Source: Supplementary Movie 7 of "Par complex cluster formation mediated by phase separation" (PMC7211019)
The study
The authors ask how the Par3/Par6/aPKC proteins become locally concentrated in polarised cells. They use purified proteins, cultured COS7 cells and Drosophila neuroblasts. This movie has no cells: it uses purified recombinant proteins in a glass flow chamber at room temperature.

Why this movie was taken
It is a fluorescence photobleaching (FRAP) test on a droplet in a 1:1 mixture of Par3N (an N-terminal fragment of rat Par3, containing its NTD and three PDZ domains) and mouse Par6β, 25 µM each. A companion movie tests Par3N without Par6β. Green is iFluor 488 dye attached to a small fraction of the Par3N; Par6β is not shown in a separate colour. A 488-nm laser is used to bleach the green signal, on a Leica SP5 confocal microscope. One panel. The printed clock runs from 00:00:00 to 00:02:23, apparently hours:minutes:seconds, so about 143 s over 51 frames (about 2.9 s apart). The exact moment of the bleach in the movie is not stated. No scale bar is visible.

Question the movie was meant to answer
What happens to the green Par3N signal in the droplet after bleaching, and over what time?

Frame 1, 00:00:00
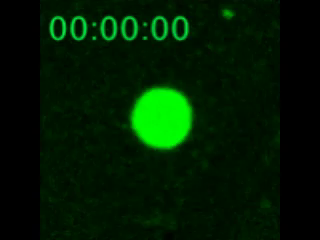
Purified Par3N has condensed into a protein-rich droplet that coexists with a dilute solution: the labelled protein fills a single round body evenly, while the surrounding buffer is almost dark. From other work, the Par3 NTD self-associates head to tail into oligomers, and Par3 PDZ domains can bind the C-terminal tail of Par6. An oligomer therefore offers many Par6 docking sites, and such multivalent contacts probably help hold this network together, although Par6β is not visible here and its presence in the droplet is inferred. In cells, this kind of assembly could concentrate the Par complex at one patch of cortex.

The smooth, circular outline fits a liquid shaped by surface tension, but a droplet that formed as a liquid and later gelled would also look round. Bleaching tests this: it destroys the dye but leaves Par3N in place, so signal returns only if unbleached molecules move in, either from elsewhere in the droplet or from solution. Fast return would mean short-lived bonds, slow or partial return a more fixed network.

The droplet shows no dark bleached zone, so it appears to be in its pre-bleach state. Its signal looks saturated, which could hide modest internal differences and the last part of any recovery.

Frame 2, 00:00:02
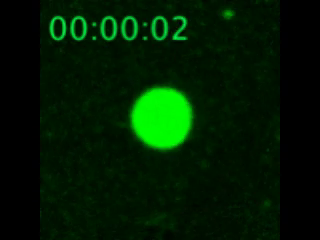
The Par3N droplet did not visibly change over these roughly three seconds: it keeps the same size, outline and even signal, with no bleached zone, so this still looks like the pre-bleach baseline. The condensed protein and the dilute solution around it therefore appear to be in balance, or changing too slowly to see in one interval.

That steadiness says nothing yet about how mobile the molecules are. Par3N could be swapping binding partners and moving through the droplet continuously, or be locked in a network, and a uniformly labelled droplet would look the same either way. Only bleaching can tell the two apart. Routine scanning causes no obvious dimming here, although the saturated signal could hide a small loss.

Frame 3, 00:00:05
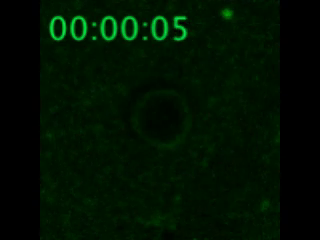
The laser has now destroyed the dye on nearly all the Par3N in this plane of the droplet, between about 2 and 5 s. The interior has fallen from saturated to slightly darker than the surrounding solution, while a bright speck well away from it persists, so this is local bleaching rather than lost focus. The condensate itself is very probably still there: a faint ring marks its old boundary at almost the same size.

That ring could be fresh labelled Par3N arriving from solution and binding at the surface first, or edge molecules that escaped the bleach; only its later behaviour can separate these. A slightly darker zone just outside suggests that nearby dilute Par3N was bleached too, or is being captured by the droplet.

One earlier point needs qualifying: with almost no bright pool left in this plane, recovery depends largely on the sparse supply from solution, so slow return would not by itself prove a fixed network.

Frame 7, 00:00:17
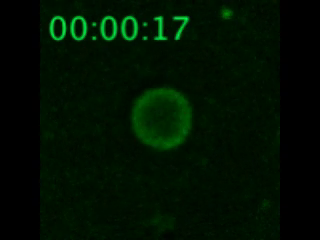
Unbleached Par3N is entering the droplet from the surrounding solution and working inward. Over 12 s the faint rim brightens about threefold and broadens into a thick band, while the centre lags at a little under half the rim's signal. A static edge that merely escaped bleaching would not gain signal, so the ring is now best explained by arriving protein.

The core is not silent, however: it starts to brighten evenly within 3 s of the bleached frame, too early and too flat for protein that has diffused in from the edge. Signal from unbleached or refilling Par3N just above and below this plane probably adds to it; a small, fast, uniform recovery of unknown cause has also been reported in fully bleached PGL-3 droplets (PMC8580480).

The droplet keeps its size, so bleached molecules are probably leaving about as fast as bright ones enter, as expected if the contacts between Par3N molecules, and those with Par6β, are reversible. The inward gradient means that Par3N is not mixing instantly inside: repeated rebinding probably slows its diffusion. The supply from solution therefore looks less limiting than I suggested, although the signal is still far below its pre-bleach level, and a slow or immobile fraction remains possible.

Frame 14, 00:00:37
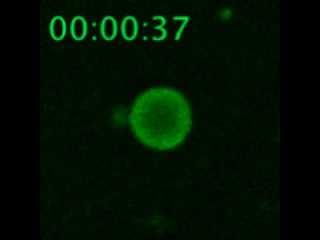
Unbleached Par3N keeps entering the droplet and has now reached its core. The rim brightens steadily over these 20 s with no sign of a plateau, and the centre, under half as bright as the rim at 17 s, has doubled to nearly the level the rim had then. This argues against a wholly locked core, although exchange above and below this plane may add to the central signal.

The edge remains brightest but still below its pre-bleach level. If diffusion inside were the only brake, the edge should refill almost at once; if entry were the only brake, the interior should stay even. Supply across the surface and slow, rebinding-hindered movement inside therefore probably both set the pace.

A small, blurred Par3N-rich body appears beside the droplet at about 34 s and is clearer by 37 s. It is probably another condensate drifting into focus rather than a bud, since it shows up within two frames and no outgrowth precedes it. The two have not visibly merged, and the even rim recovery predates its arrival.

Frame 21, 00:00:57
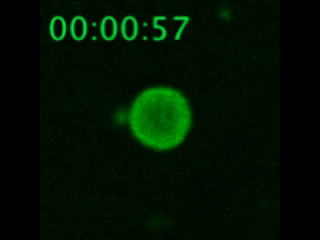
Unbleached Par3N is still replacing bleached Par3N, now more gradually. The edge brightens in small steps and the dark core shrinks and fills in, yet about 52 s after bleaching the centre is still dimmer than the rim was at 37 s. The inner protein therefore trails the edge by more than 20 s, as expected if Par3N must repeatedly release and rebind partners, other Par3N and probably Par6β, to move inward. A uniformly fluid, fast-mixing interior would have evened out by now. Because the rim is itself still rising and below its pre-bleach level, entry from solution probably remains a second brake, and an immobile fraction cannot yet be judged.

The small neighbouring condensate becomes brighter and sits slightly closer to the droplet, but its blurred width barely changes. Drift into the focal plane would brighten it, and so would its own exchange of Par3N if the bleach had reached it; these frames do not separate the two. It stays beside the droplet for about 20 s without fusing. That could mean slow, viscous coalescence, but it may not be touching, or may lie at another height, so it is weak evidence against liquidity.

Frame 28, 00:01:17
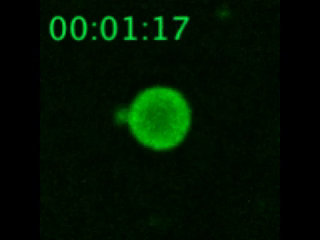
Unbleached Par3N continues to replace bleached Par3N throughout the droplet, at a slower, steady pace. The bright outer band strengthens and thickens inward, and the core keeps gaining signal, yet about 72 s after bleaching the centre remains about a third dimmer than the rim and the whole droplet is below its saturated starting level. The small Par3N-rich body far away dims rather than brightens, so a rising laser or detector is unlikely to explain the gain.

Because even the core is still filling, an immobile fraction cannot yet be separated from protein that simply exchanges slowly. Recovery of a whole bleached droplet combines unbinding, rebinding, diffusion and entry, so its pace does not give a bond lifetime.

The neighbouring condensate now seems to abut the droplet; its signal flickers a little around a slow rise. It has not fused, and the droplet stays round and the same size.

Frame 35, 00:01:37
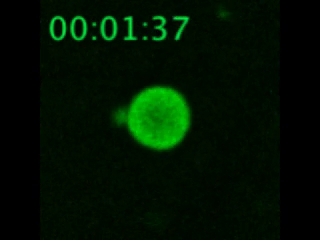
Par3N exchange continues across the whole droplet, with rim and core gaining by similar proportions, about a tenth each over these 20 s. The bright outer region broadens and the dim core shrinks to a diffuse central patch with no sharp boundary, but about 92 s after bleaching the centre is still roughly a third dimmer than the rim.

That persistence is informative. The core brightened earlier than simple inward diffusion would allow, and now lags behind what the same diffusion would predict. One uniform mobility therefore fits poorly: protein seen from above and below the plane may have added early signal, and a slower or partly immobile fraction may hold back the late signal. A permanently locked core is unlikely, because recovery has not levelled off.

The solution stays almost dark while the droplet refills, so its dilute Par3N must be drawn from a large volume and concentrated by binding inside, perhaps replenished by unbleached droplets elsewhere. The small neighbour is probably not a major source: the droplet's rim shows no lasting bright patch beside it. The two still have not fused, and the droplet's round shape and size hold.

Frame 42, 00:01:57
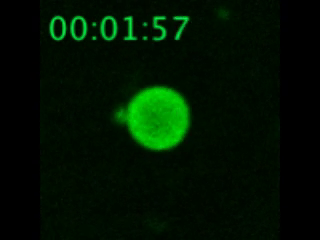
Par3N exchange continues, and the core is now catching up with the rim. Averaged over each region, the core gains about a fifth of its signal over these 20 s and the outer region somewhat under a tenth, both clearly above the flicker between frames. About 112 s after bleaching the centre is roughly a quarter dimmer than the rim, compared with a third 20 s earlier, so unbleached protein has spread through most of the condensate, as expected if its bonds to other Par3N, and probably to Par6β, keep breaking and re-forming.

The rim itself is still rising and below its starting level, so slow entry from solution probably still holds back recovery, alongside slow movement inside. A smaller labelled pool after bleaching or a partly immobile fraction could also contribute.

The small neighbour has now stayed beside the droplet for over 80 s without fusing, though contact at the same height remains unproven. A very faint haze near the droplet's edge from about 108 s is probably another condensate out of focus.

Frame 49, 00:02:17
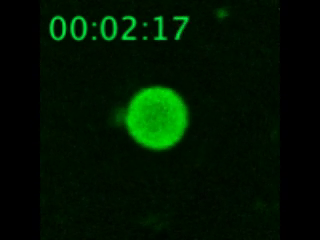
Par3N recovery appears to level off: over these 20 s the rim hardly changes and the core gains only a few percent, about twice its frame-to-frame flicker. About 132 s after bleaching, the droplet shows about 70% of its saturated starting signal, and the centre remains nearly a quarter dimmer than the rim.

The levelling cannot be read as exchange alone, because the focal plane seems to shift from about 128 s. The distant Par3N-rich body brightens again and the solution's signal rises slightly, while the small neighbour loses about half its peak and the droplet's cross-section shrinks by about 2%; a laser change would have moved them all the same way. The plane may now cut the droplet at a different height, which could hide a late gain or imitate a plateau.

The remaining dip is still informative: if bleaching had only shrunk the labelled pool, full mixing would leave a dimmer but even droplet. Either inward movement is still finishing slowly, or some core Par3N is held in longer-lived contacts.

The neighbour fades without a bright patch or bulge appearing on the droplet, so it is leaving focus rather than fusing. It may never have touched the droplet, so its failure to merge says little about viscosity.

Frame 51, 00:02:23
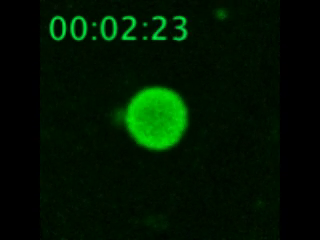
The Par3N droplet did not visibly change over these last six seconds: small brightness shifts at the rim and in the core are about as large as frame flicker, and the central dip is still there about 138 s after bleaching. The interval is too short, and the recent focus shift too confounding, to tell a true plateau from very slow exchange, so a long-lived core fraction remains unproven.

Taken together, the movie shows that a substantial fraction of Par3N in this condensate is mobile: a nearly fully bleached plane refilled, mainly from the edge inward, over about two minutes, while the droplet kept nearly the same size and its round shape. That fits a dense but dynamic network, probably held by many reversible Par3–Par3 and Par3–Par6β contacts. The signal reached about 70% of its clipped starting level, so the true recovered fraction is probably lower, and only comparison with the Par3N-alone movie can show what Par6β contributes. The neighbouring condensate remains dim and unfused, so its fading has not continued.

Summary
Par3N forms a dense, round condensate in balance with dilute protein. Reversible Par3–Par3 contacts, and probably Par3–Par6β contacts, may hold it together, but Par6β is not visible here. At 0 and 2 s the droplet is evenly labelled and saturated. By 5 s the laser has bleached nearly all Par3N in this plane, leaving a faint rim. By 17 s unbleached Par3N has built a bright outer band and the core has begun to brighten; by 37 s the core's signal has doubled again. By 57 s the rim is strong and the core still lags; by 117 s the centre is about a quarter dimmer than the rim. Little net change follows to 143 s, but the focal plane seems to shift from about 128 s. The droplet nearly keeps its size and stays round, so bleached molecules probably leave about as fast as bright ones enter. The edge-to-centre order suggests supply from outside and slow movement inside, probably hindered by rebinding. Bond lifetimes cannot be read from this.

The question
Par3N signal returns over about two minutes after the bleach between 2 and 5 s, so a substantial fraction of Par3N is mobile and exchanging. Averaged over the droplet, the signal reaches about 17% of the displayed starting level at 17 s, 46% at 57 s, 69% at 117 s and 71% at 143 s; an exponential fit gives a time constant of roughly 65 s. The movie clearly answers whether Par3N recovers and roughly over what time, but only partly how much: the start is clipped, so the true fractions are probably lower, and the late focus shift makes the plateau uncertain. The final dip could be slow exchange or a long-lived fraction. In the companion Par3N-alone movie a smaller-looking droplet, also clipped at the start, reaches a similar 68–69% by about 140 s, so these two single droplets show no large effect of Par6β on recovery; a controlled comparison needs more droplets of matched size.

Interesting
Par3N refills the droplet mainly from the edge inward, but not as one simple diffusing pool: the core brightens earlier, then lags longer, than a single diffusion rate predicts. Light from above and below the plane, or a mixture of fast and long-lived contacts, could cause this. I am confident of the pattern, less so of the cause. Bleaching a small central spot, then whole droplets of different sizes, and fitting diffusion and entry separately would test this.

The solution stays dark while the droplet refills, and its signal falls by nearly half by 125 s before rising slightly. A sparse dilute pool may feed the droplet, perhaps replenished by other condensates, or by protein above and below the plane; scanning bleach or focus drift could also dim the solution. Confidence is low to moderate; unsaturated three-dimensional imaging with measured dilute concentration would help.

The small neighbour stays beside the droplet for over 100 s without visible fusion. The droplet drifts along with distant bodies, which points to movement of the whole field, while the neighbour does not follow and the gap narrows, so nothing here suggests a tether. It could be slow to coalesce or lie at another height. In the companion fusion movie of the same mixture, touching droplets form a neck within about a minute yet have not rounded up after nine minutes, so a lack of fusion here is not surprising. Confidence is low; z-stacks and controlled fusion with optical tweezers would decide.

